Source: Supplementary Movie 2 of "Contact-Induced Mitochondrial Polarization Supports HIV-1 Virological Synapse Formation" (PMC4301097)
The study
The authors mix HIV-1-infected CD4 T cells with uninfected CD4 T cells and use fixed and live imaging to study how the inside of the infected cell is organised, with and without cell-cell contact.

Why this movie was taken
It is a live recording of untreated cells. Infected Jurkat CD4 T cells (primary CD4 T cells if this is Movie 4) carry a virus whose structural protein Gag is fused to GFP (green); their mitochondria are labelled with MitoTracker (red). Uninfected primary CD4 target cells are unlabelled. The file opens with a transmitted-light view; later frames show fluorescence on black with white cell outlines. Single panel. Fluorescence images are maximum intensity projections through depth, one every 2 min, with a printed clock in minutes; in the paper's live-imaging figures, 0 min is the start of contact. Scale bar 5 µm.

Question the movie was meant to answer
How are Gag and mitochondria distributed in an infected T cell over time, and does this depend on contact with an uninfected cell?

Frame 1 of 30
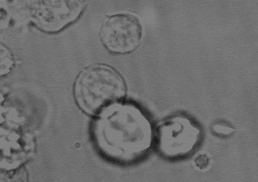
HIV-1 can pass directly between CD4 T cells where an infected cell touches an uninfected one. In such pairs, Env on the infected cell binds CD4 on the target, and adhesion molecules help hold the two membranes together. Gag, made in the cytosol, assembles into virus particles at the plasma membrane and can concentrate at this contact, the virological synapse. Other work shows that the infected cell can also turn its microtubule-organising centre and secretory organelles toward the contact, as T cells do at immune synapses. Mitochondria travel on microtubules, and could supply ATP and buffer calcium there. Gag-GFP and MitoTracker will test whether the two gather together, and whether contact is what draws them.

At this moment several cells are rounded, with no obvious leading edge or trailing uropod. Three form a chain, one pair apparently overlapping and the next abutting, while a fourth stands alone nearby. The two dark-rimmed, refractile cells probably lie at a different height from their paler neighbour, so overlap alone does not prove membrane adhesion. Transmitted light shows granular interiors but neither Gag nor identifiable mitochondria, so which cell is infected, and whether it is already polarised, remains open.

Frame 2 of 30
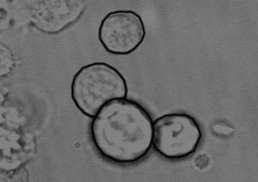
The cells have not changed: every granule and internal fold sits exactly where it was, so this is the same moment with the authors' outlines drawn over four cell borders. The heavier edges are therefore tracing, not cortical actin or membrane remodelling.

The tracing does show which cells to follow. The middle cell of the chain borders two neighbours, so if it proves to be the infected one, it could form contacts on two sides and would have to divide Gag and mitochondria between them or favour one. The separate fourth cell touches none of the other three, and would be a useful contact-free comparison only if it too carries Gag-GFP. The shared borders as drawn are the authors' reading of where cells meet. They do not show that Env has engaged CD4 or that a synapse has formed, and the infected cell remains unidentified until fluorescence appears.

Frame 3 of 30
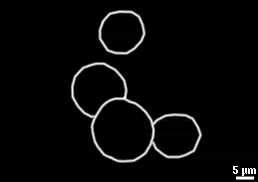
The cells show no new behaviour here: the outlines match the previous tracing, now with the transmitted-light image removed. The empty interiors cannot mean that these cells lack Gag or mitochondria. Every living T cell has mitochondria, yet no MitoTracker signal appears in any of the four, so the fluorescence is probably just not displayed yet.

The scale bar does give cell sizes. The middle cell is roughly 17 µm across, its paler neighbour about 15 µm, and the other two about 12 to 13 µm. Jurkat cells are usually larger than primary CD4 T cells, so the middle cell is a reasonable guess for the infected one, though activated primary cells enlarge and size alone cannot settle it. Its drawn borders span about 10 µm with the paler cell and 5 µm with the smaller one. If those are true membrane contacts, Gag could concentrate in just part of either.

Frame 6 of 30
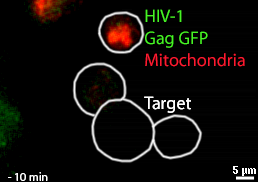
The lone cell is the clearest infected cell, and the clock, at −10 min, places it before contact. It is still about 3 µm from its nearest neighbour and about 13 µm from the large middle cell. Its mitochondria are already gathered into a dense, two-lobed mass, offset toward the side facing the chain, so clustering does not need an established contact. This probably reflects mitochondria held on microtubules around the organising centre, beside the nucleus, though one time point cannot show whether they are moving toward the target.

Gag is weak and diffuse, with no bright patch at the membrane, as expected of mostly unassembled protein. Its overlap with mitochondria could come from the depth projection or bleed-through.

The middle cell carries neither label, so my guess that it was infected was wrong; it and its smaller neighbour look like targets. The paler cell has faint traces of both signals and remains ambiguous.

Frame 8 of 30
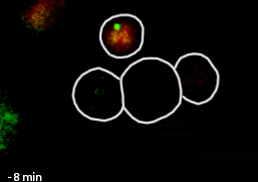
The chain has swung toward the infected cell without touching it yet. The large target travelled about 13 µm in 2 min, narrowing its gap from roughly 13 to 2-3 µm, while the paler cell stayed almost in place like a pivot. That pace fits T-cell crawling, though passive drift of loosely attached cells could do the same.

Inside the infected cell, a compact Gag patch nearly 2 µm wide now lies on the side away from the approaching target. A single HIV-1 particle takes several minutes to assemble, 8-9 min for 90% completion in HeLa cells (PMC2766258), so the patch was probably Gag already clustered that moved together or into the imaged depth. Projection cannot show whether it lies at the plasma membrane.

Mitochondria remain clustered but nearly central, so their earlier targetward offset was not a stable polarity. MitoTracker also faded in a distant cell, so its dimming here is probably optical. The smaller cell has a faint, diffuse MitoTracker haze that the large target lacks, so it may not be an unlabelled cell; the paler cell's few Gag specks remain ambiguous.

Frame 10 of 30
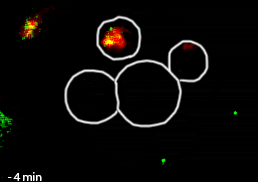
The infected cell keeps its mitochondria in one tight mass without touching a target: the large cell comes within about 1 µm at −6 min, but a gap of about 2 µm separates them at −4 min. The mass now sits to one side of a clear area edged by faint mitochondrial strands, probably the nucleus, and slightly away from the large target. Nuclear position, rather than target attraction, may therefore set this asymmetry. MitoTracker also brightened in the distant cell, so better focus probably explains much of the sharpening.

Gag did not keep its compact patch. Only a small, dim spot remained by −6 min, and the strongest Gag signal now overlaps the mitochondria, though projection cannot show association. My reading of the patch as clustered Gag in the cell is now less secure: GFP-bright specks lie outside cells, so it could have been a passing particle or aggregate.

The smaller target rounded up and its border with the large cell shrank from about 8 to 5 µm. MitoTracker spread broadly through it at −6 min and formed a cap opposite that border at −4 min, while the large target stayed dark. These are probably labelled mitochondria; dye transfer or autofluorescence are possible.

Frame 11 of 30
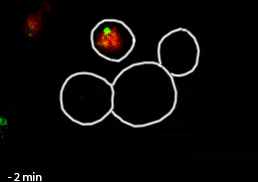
The infected cell again shows a compact Gag patch about 2 µm wide, still before contact and on the side away from the large target, so target attachment is not needed to form it. The small, dim spot of 2 min ago lay at almost the same place relative to the cell, and the patch moved with the cell as it shifted nearly 2 µm. That weakens my passing-particle explanation: a persistent Gag cluster going in and out of focus now fits better. It sits at the edge of the mitochondrial mass, its centre more than 2 µm inside the outline, but in projection it could still be on the upper or lower plasma membrane.

The mitochondria remain in one mass, not turned toward the target. Their blurring, with dimming in the distant cell and loss of the smaller target's weak cap, suggests a focus change rather than mitochondrial dispersal or depolarisation. The infected cell and large target shifted the same way while their gap widened from about 2 to nearly 3 µm, so this was shared drift with no approach.

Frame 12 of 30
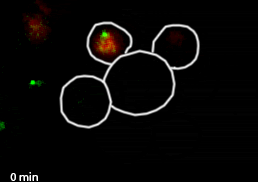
The infected cell now meets the large target, along a drawn border of about 5-6 µm, but neither Gag nor mitochondria have yet turned toward it. The target closed most of the gap: it moved about 3 µm while the infected cell shifted about 1 µm and the paler cell stayed nearly in place, so this interval looks like real approach rather than shared drift. The infected cell follows the target's curve, as a soft cell pressed or held against another would. Env-CD4 binding and adhesion molecules probably begin to act here, though a shared outline cannot show that.

The Gag patch keeps its place within the cell, opposite the contact and about 8 µm from its middle. Contact therefore begins with some Gag already clustered on the far side and dimmer Gag spread over the mitochondria, so synaptic enrichment could draw on either pool or on newly made protein. The mitochondrial mass stays beside the patch, its offset within earlier variation. The smaller target's weak MitoTracker cap has returned, which favours a focus effect over lost mitochondrial signal.

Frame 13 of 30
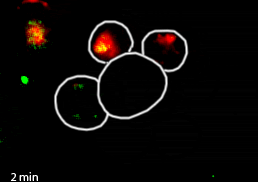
The infected cell keeps its contact with the large target, and the drawn border lengthens modestly, from about 5 to 6-7 µm, as the target shifts about 2 µm. Adhesion may be stabilising the pair, but the outline cannot show it.

The far-side Gag patch has disappeared, and the strongest Gag signal now overlaps the mitochondria, about 5 µm from the middle of the contact. This is not convincing transport toward the target: as at −4 min, the patch is lost when mitochondria sharpen. Patch and mitochondria probably sit at different heights, with the patch perhaps near the upper or lower membrane. The mitochondrial mass touches one end of the contact, but its densest part lies off to the side, so polarisation remains unproven. MitoTracker also brightens in the distant cell, making increased mitochondrial activity an unlikely explanation.

The smaller target's signal resolves into a clump with strands, so its weak cap was probably genuine mitochondria. They lie opposite its border with the large cell, without clear Gag.

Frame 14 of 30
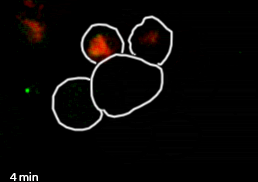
The infected cell holds onto the large target through 4 min, and its mitochondria may be starting to gather at the contact. The drawn border stays about 7 µm long, but the centre of the mitochondrial mass lies roughly 1 µm nearer to it, and its dense part now abuts one half of the border. Microtubule-based movement toward the synapse could do this, as could rotation of the whole cell, and one small step cannot separate either from earlier variation.

Gag shifts with the mass but forms no band or patch at the contact. Gag and MitoTracker signals also dim in the distant cell, so the weaker Gag is probably not a real loss.

The smaller target changes most: it moves about 4 µm, lengthens from roughly 10 to 12 µm and gains an uneven edge facing the infected cell, narrowing their gap from about 2.5 to 1.5 µm. This suggests active, actin-driven crawling rather than drift alone. Its mitochondria now lie centrally, so their placement opposite the large cell was not stable polarity.

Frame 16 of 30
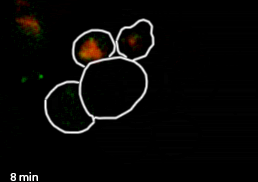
The infected cell's mitochondria lean toward the large target from 4 to 8 min, coming closest at 6 min. The broad face of their triangular mass faces the contact, and its centre lies about 3 µm from the border at 6 min and 3.5 µm at 8 min, along a border about 7 µm long. Only the 6 min offset clearly exceeds the lean seen at −10 min, before contact, so this may be an early contact response, with the microtubule-organising centre turning toward the target, or ordinary fluctuation. Shared drift carried the cells a few micrometres without separating the pair, which supports real adhesion.

Gag has not followed in a distinct way. It mostly overlaps the mitochondria, with a small spot at the apex farthest from the contact and no band along the border.

The smaller target closed its gap and now abuts the infected cell over about 2-3 µm, while its border with the large target halved from nearly 8 to 3-4 µm and a lobe extended away from the infected cell. That fits active crawling, perhaps with the lobe as its rear. Its faint Gag specks resemble those in the paler cell and are not evidence of viral transfer.

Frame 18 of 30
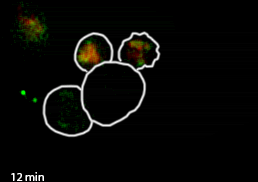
The infected cell holds its contact with the large target through 12 min, but its mitochondria are losing their lean toward it. The mass sat nearly 2 µm back from the border at 10 min; at 12 min one corner touches it again, yet the mass as a whole is almost central, as it was before contact. Polarisation is therefore not established by contact alone at this stage. A Gag spot persists at the far apex, brightest at 10 min, and no band forms at the contact.

The smaller cell rounds up, pulls in its lobe, and by 12 min lets go of the infected cell, keeping its border with the large one. Its scalloped edge suggests ruffling or blebbing, though stress is possible. It showed almost no signal at 10 min, yet now has clear MitoTracker and Gag-GFP. Because the distant cell and extracellular specks brightened too, focus probably explains the suddenness. Calling it a target now looks wrong: both labels suggest another infected cell rather than rapid viral transfer. One of its Gag patches lies near the large cell, a possible second synapse, but seen only once. The paler cell also shows weak Gag-GFP well above the large target's, so it may be infected too.

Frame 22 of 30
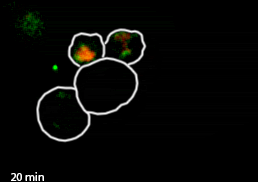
The infected cell keeps its contact with the large target for 20 min, and its mitochondria lose and then regain their lean toward it. The mass lay near the cell's centre at 14-16 min, 4-5 µm from the border, then moved to about 2.5 µm by 20 min, nearer than at any time since contact began. The 16 min view is blurred, but the loss had begun earlier, so this is not a continuously held polarity. Microtubule-based movement could bring the mass back; the cell also shortens along this axis, which would close the space without transport.

Gag still forms no band there. Its far-apex spot flares at 16 min while mitochondria blur, and is much weaker at 20 min as they sharpen, which again suggests different heights, though a passing bright particle could explain the flare.

The second labelled cell, touching the target throughout, offers a stronger synapse candidate: Gag near the contact recurs at 14 and 20 min, so it is no longer a single sighting. That Gag sits about 2 µm inside the border at 20 min, and most MitoTracker signal lies at the opposite pole, so the two need not polarise together. The near-total signal loss at 18 min is probably focus. By 20 min this cell also touches the first infected cell again.

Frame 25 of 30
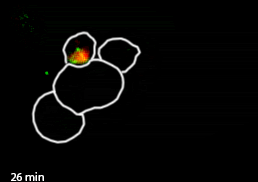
The infected cell now polarises its mitochondria clearly toward the large target. Their mass comes within about 2 µm of the contact at 24 and 26 min, offset from the cell's centre by about half its radius, far more than before contact. Its sideways offset has gone by 26 min, and the mass is tighter, about 3 µm deep against 5 µm at first contact. Microtubule anchoring probably holds it there; shortening of the cell along this axis also helps close the space. The border, still about 7 µm across, bows into the target at 26 min, suggesting close apposition.

Gag gives its first hint of enrichment at the contact: a bright margin lies between the mitochondria and one part of the border at 26 min. It is one sighting, and projection cannot place it at the membrane. The Gag spot flares at 22 min and persists, smaller, at 24 and 26 min at the rear of the mitochondrial mass, but that is now near the cell's middle, about 4 µm from the contact, so it has moved inward with the mass.

The second labelled cell parts from the first by 24 min, again shows Gag near the target, then loses nearly all signal by 26 min while the first stays sharp; it probably left the imaged depth.

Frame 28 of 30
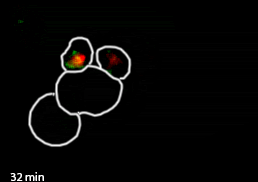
The infected cell keeps its contact for 32 min, and Gag and mitochondria now look partly sorted: a Gag-GFP margin again lies between the mitochondria and the border. It is still present at 28 min, blurs into diffuse Gag at 30 min and is distinct again at 32 min, when about 40% of the cell's Gag signal but only a quarter of its MitoTracker lies within 2 µm of the contact. Gag may be gathering at the contact-facing membrane, though the margin is uneven along the border. The Gag spot behind the mitochondria persists, so that pool has not emptied into the contact. The mitochondrial mass backs off slightly, from about 2 to nearly 3 µm from the border, and its brightest clump sits to one side from 28 min, so its orientation is less square than at 26 min.

The second labelled cell rounds up, losing its scalloped edge. When its signal returns at 32 min, a small Gag patch abuts the target border while mitochondria lie centrally. This strengthens its case as a synapse candidate, and shows its mitochondria were not fixed at the opposite pole.

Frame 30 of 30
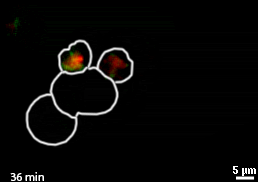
The infected cell holds its contact for 36 min and ends with Gag-GFP along most of the roughly 7 µm border. The contact-facing Gag margin is softer at 34 min but still richer in Gag than in mitochondria, and at 36 min it is more even and wider, as partial synaptic enrichment would be. Other live imaging likewise finds Gag moving to an established contact after adhesion (PMC6334456). Much Gag still overlaps mitochondria and the spot behind them persists, dimmer, so Gag has not moved wholesale. The mitochondria lie nearly 3 µm from the border, still leaning toward the target but less than at 24 min. The opposite edge becomes notched, possibly by cortical ruffling.

The second labelled cell keeps Gag facing the target, about 2 µm inside the border at 34 min and 1 µm at 36 min, now beside a mitochondrial extension. Its MitoTracker spread coincides with brightening in the distant cell, so focus probably contributes.

No Gag-GFP appears in the target, so transfer is not shown. In this cell mitochondria were already clustered before contact; during contact they shifted toward the target and packed more tightly, while the whole cell shrank, so contact need not explain all of it.

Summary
HIV-1 can spread where an infected T cell touches an uninfected one: Env binds CD4, and Gag can assemble at the joined membranes. Mitochondria, carried on microtubules, may gather nearby if the infected cell turns its organising centre toward the target.

From −10 min, the lone infected cell already held its mitochondria in one mass, and by −8 min a compact Gag patch lay on the side away from the approaching target. Contact began at 0 min with both arrangements little changed. Mitochondria leaned weakly toward the target at 4-8 min, returned to the cell's centre by 14-16 min, then moved in from 18 min and came within about 2 µm of the contact at 24-26 min, packed more tightly. A distinct Gag margin appeared at the contact at 26 min, blurred at 30 min, and covered most of the border at 36 min. The Gag spot moved inward with the mitochondria, staying behind them. A second cell, already touching the target before 0 min, later showed both labels and recurrent Gag near its border. No transfer was visible.

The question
The movie answers the question partly. In the first infected cell, clustering of mitochondria does not require contact (frames 6-11), and neither does formation of a Gag patch (frames 8 and 11). A clear mitochondrial offset, up to half the cell's radius, appears only about 20 min into contact (frames 22-30), and Gag enrichment beyond the mitochondria follows from frame 25. The two are too close in time to order firmly. The cell also shortened from about 11 to 8 µm along the axis to the target, so lost space, as well as transport, could bring the mass nearer. The second cell's Gag and mitochondria do not consistently coincide.

This movie has no contact-free control, but related recordings from the same study help. In Movie 3 mitochondria and Gag go from even to strongly offset within 4 min of contact and spread again after separation; in Movie 6, with only transient contacts, neither turns toward the target. Together they support a role for sustained contact, with this cell responding slowly.

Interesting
1. Several cells appear to shrink: the first infected cell's outlined area falls by about 43%, the second labelled cell's by nearly half, and the large target's by about 30% from its peak, as it flattens. The paler cell changes least. Because the unlabelled target shrinks too, infection or dye alone is an unlikely cause; light damage, changing height or shape are possible. Measure volume from z-stacks with a membrane dye, add a caspase reporter and vary light exposure.

2. Two Gag-expressing cells touch one target late in the movie, so it could receive virus from both. Shared contact is fairly certain; two functional synapses are not. Label the two viruses differently, test for both in the target and block Env-CD4 binding.

3. A Gag spot persists behind the mitochondria while contact-facing Gag appears, suggesting separate pools, with the later one perhaps newly assembled. The spot came about 3 µm nearer the contact along with the mitochondria, so the two may be linked or merely stacked in depth. Confidence is low because projection hides depth. Photoconvert the spot, then follow old and new Gag in three dimensions.

